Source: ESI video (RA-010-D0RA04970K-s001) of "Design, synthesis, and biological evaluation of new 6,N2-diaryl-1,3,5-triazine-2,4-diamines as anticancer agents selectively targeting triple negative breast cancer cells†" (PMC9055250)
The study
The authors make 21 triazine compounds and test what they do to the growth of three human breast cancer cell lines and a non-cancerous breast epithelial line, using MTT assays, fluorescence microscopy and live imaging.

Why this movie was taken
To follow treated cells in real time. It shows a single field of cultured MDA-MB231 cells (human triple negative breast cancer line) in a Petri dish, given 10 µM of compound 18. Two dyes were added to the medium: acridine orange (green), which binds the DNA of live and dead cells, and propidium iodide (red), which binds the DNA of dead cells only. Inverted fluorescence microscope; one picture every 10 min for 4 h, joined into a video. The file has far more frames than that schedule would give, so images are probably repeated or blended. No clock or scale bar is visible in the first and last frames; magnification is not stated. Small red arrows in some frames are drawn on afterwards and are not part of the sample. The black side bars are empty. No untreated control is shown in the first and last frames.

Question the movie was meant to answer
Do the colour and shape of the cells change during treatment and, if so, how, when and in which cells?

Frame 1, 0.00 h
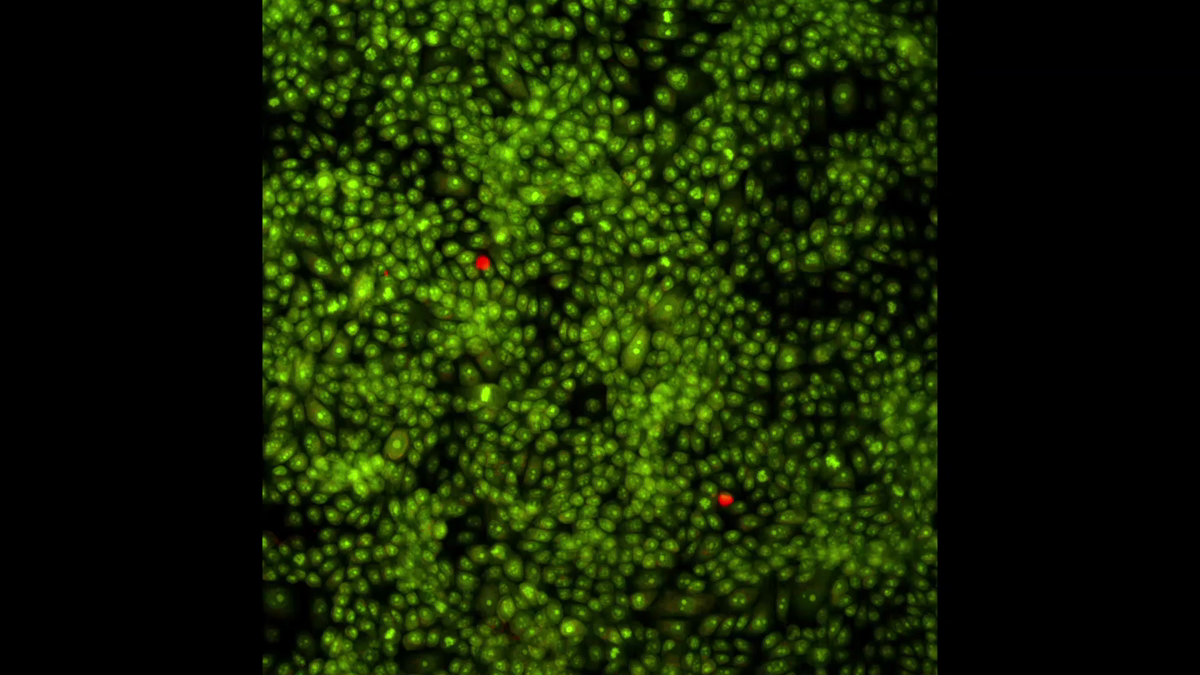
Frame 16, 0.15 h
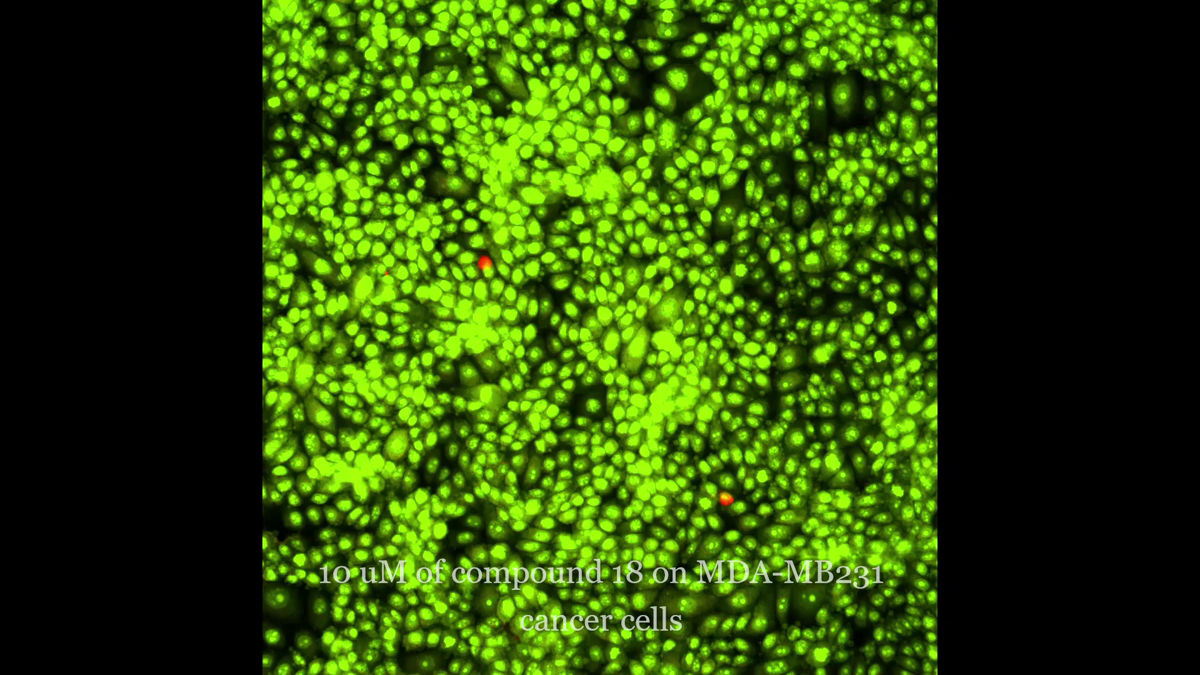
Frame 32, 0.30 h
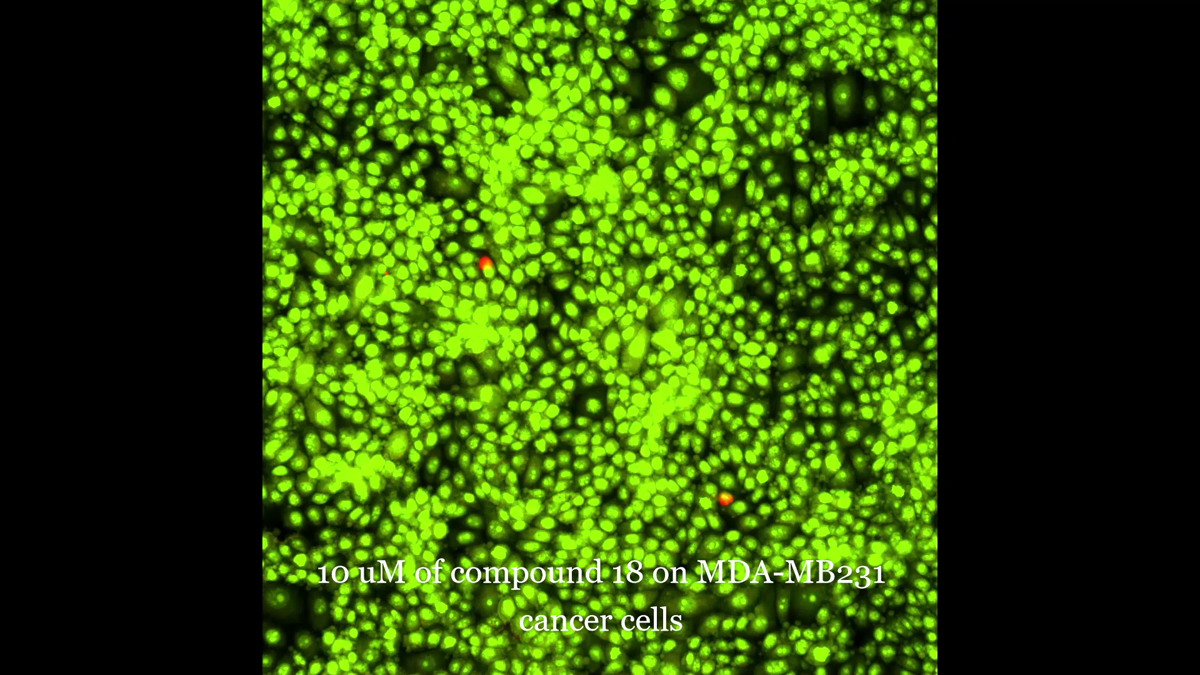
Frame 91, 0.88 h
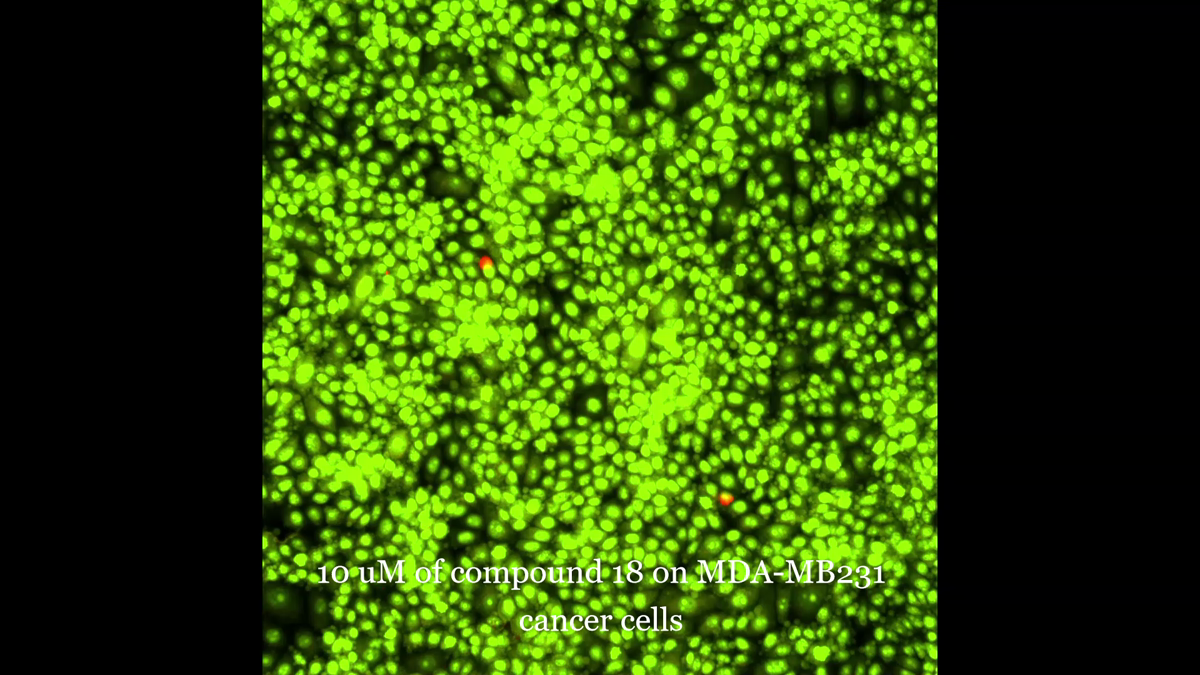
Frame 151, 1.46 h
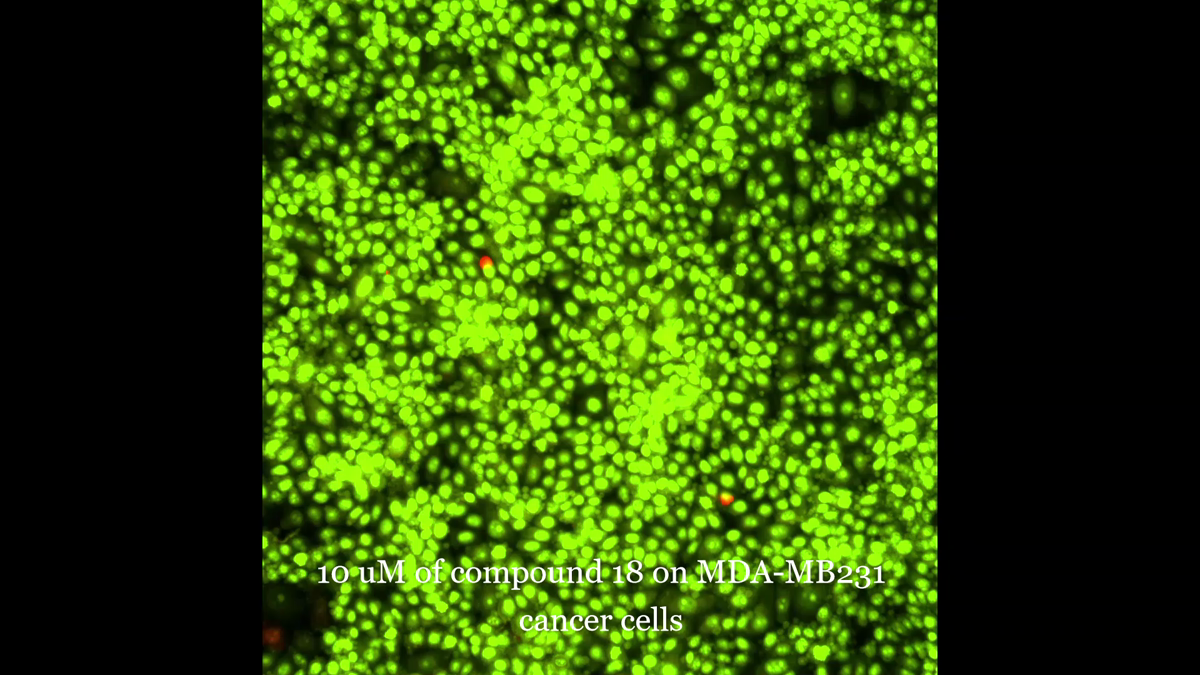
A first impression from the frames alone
Membrane failure follows local crowding, from sparse areas to packed clumps. Seen: propidium iodide entry begins in the lower-left gap near 1.2 h, appears at separate sparse sites by about 1.8 h, spreads into adjoining groups and reaches packed clumps last. Inference: the delay could come from less exposed surface per cell, shared depletion of compound or dye, light shielding in piled cells, cell-cell contact signalling, or injury passing between neighbours. The order is clear, but the cause is not, and the dose each cell receives may depend on density.

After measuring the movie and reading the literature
Cells beside gaps leak before crowded cells
In one dish of dyed, drug-treated breast cancer cells, those beside open gaps tend to lose green dye and let in the red death dye roughly 45 minutes before those in packed clumps, but with no dye-only or no-light control the drug, the dye and the lamp cannot be told apart.

What cannot be tested comes first: there is one field, no second movie, and no vehicle, dye-only, dark or plated-density control, so cause is open. A check made after my first draft also went against part of it. If every cell leaked at the same moment but packed cells simply ended dimmer, a fixed red threshold would give the same correlation with gaps (-0.639) as I measured (-0.645). That measure and its one-hour delay are withdrawn as proof.

The order survives on measures that this objection does not explain. Timed at 25% of each cell's own final red signal, 75 of the first 100 leakers among 1,079 nuclei lie in the most open quarter and none in the most packed; 62 of the last 100 lie in the most packed. The correlation is -0.622, against +0.046 in the simulation. Loss of green dye, which comes before red entry in 95% of nuclei, gives the same order. The delay is about 4.5 to 5.2 images, or 45-50 minutes. It is a tendency: 35 of 270 most-open cells leak late, and in the only 25 strictly unclipped nuclei the green-loss trend is not significant.

Openness, not neighbour number, is the predictor; counted density adds nothing once gaps are known. Spread between neighbours is not supported: it appears with raw signal but in 0 of 6 intervals with local contrast, as haze would produce.

The insult is inferred. Acridine orange stayed in the medium at roughly 30 µM by my arithmetic during repeated imaging. Elsewhere 2.5 µM with repeated light made lit HeLa cells lose green and gain red in about five hours, while unlit neighbours stayed green. The source paper found 15% inhibition at 12 h with 125 nM, while nearly all nuclei here are red by the end at 10 µM. Dye plus light is a likely contributor; the 80-fold higher dose is an alternative. Brighter nuclei leak slightly later, so dye load alone does not set the order.

The paper reports green turning red and infers apoptosis; Fig. 3, the graphical abstract and S35 show no spatial order. Density protection is well known. This is an ordinary new instance with an uncontrolled cause. The deciding experiment is patterned densities with dye only, light only, and compound with end-point dye.

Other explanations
1. Display, amplitude or background processing makes the order. For: fixed-threshold rho is reproduced by amplitude alone (-0.639); clipped green; straight-edged dark patches; small excess of axis-aligned gradients in dark regions (0.123-0.128 against 0.103-0.107). Against: relative PI onset and AO loss keep the order and a simultaneous-leak simulation does not give it (+0.046); offset subtraction should make fractional AO loss in clumps look earlier (inference). About 15% as main cause.
2. Injury spreads between neighbours. For: with raw PI new leakers lie nearer old ones than crowding-matched draws (20.2 px against 23-29 in mid-movie), residual correlation 0.50 at 5-15 px. Against: with local contrast 0 of 6 intervals are significant (p 0.077 to 0.88) and the residual is 0.06; split-half reliability of that measure is 0.73, so noise alone is an unlikely reason, though it is less precise than raw PI (0.97). Haze is the simpler reading. About 10%.
3. Density-dependent resistance (contact, lower ROS, ferroptosis-type). Precedent; no marker or inhibitor here. About 25% as contributor.
4. Local depletion of compound or dye. Precedent in bulk culture; untested here. About 30% as contributor.
5. Vignetting or dish gradient: against, position-adjusted rho -0.654 and four quadrants agree (both fixed-threshold). Under 5%.
6. PI dimmer in clumps: true (final 46 against 88), and it inflates the fixed-threshold delay, but does not explain relative onset or AO loss.

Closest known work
Nearest: PMC8616321 (opened, passages): AO plus PI with repeated light over ~5 h; HeLa lose green then gain red only where lit. Same dye sequence and time scale; no compound, no crowding analysis in passages read. What is left as new: only that the order follows openness within one field of MDA-MB-231.
PMC10054552 (opened, passages): AO toxic in the dark, far more under blue light; no spatial order in passages read.
PMC13059718 (opened, passages): high density lowers ROS and ferroptosis; density-dependent killing known since Eagle; bulk wells, other insult.
PMC11639682 (opened, passages): ferroptotic waves, resistance at high confluency; a front is shown there, not here.
PMC2001630 (opened, passages): several drugs weaker at high cell density; leukaemia-lymphoma lines, clonogenic assay.
PMC2247149 (search abstract only): spheroids resist photodynamic treatment; plateau cultures 1.3-fold.

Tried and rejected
Fixed PI threshold as sole evidence: its correlation is matched by a simultaneous-leak simulation, so the 6.3-image delay was dropped. Counted density and Voronoi area: weaker, nothing added after gap fraction. Patch-correlation timer: did not track PI. Ellipticity: no usable trend. Strict unclipped subset: 25 nuclei, AO not significant. Neighbour spread: positive with raw PI, 0 of 6 intervals with local contrast. Local-contrast onset: 44% censored. Blue channel: annotations and edge traces only. Searches for AO/PI death order by density found no direct match.

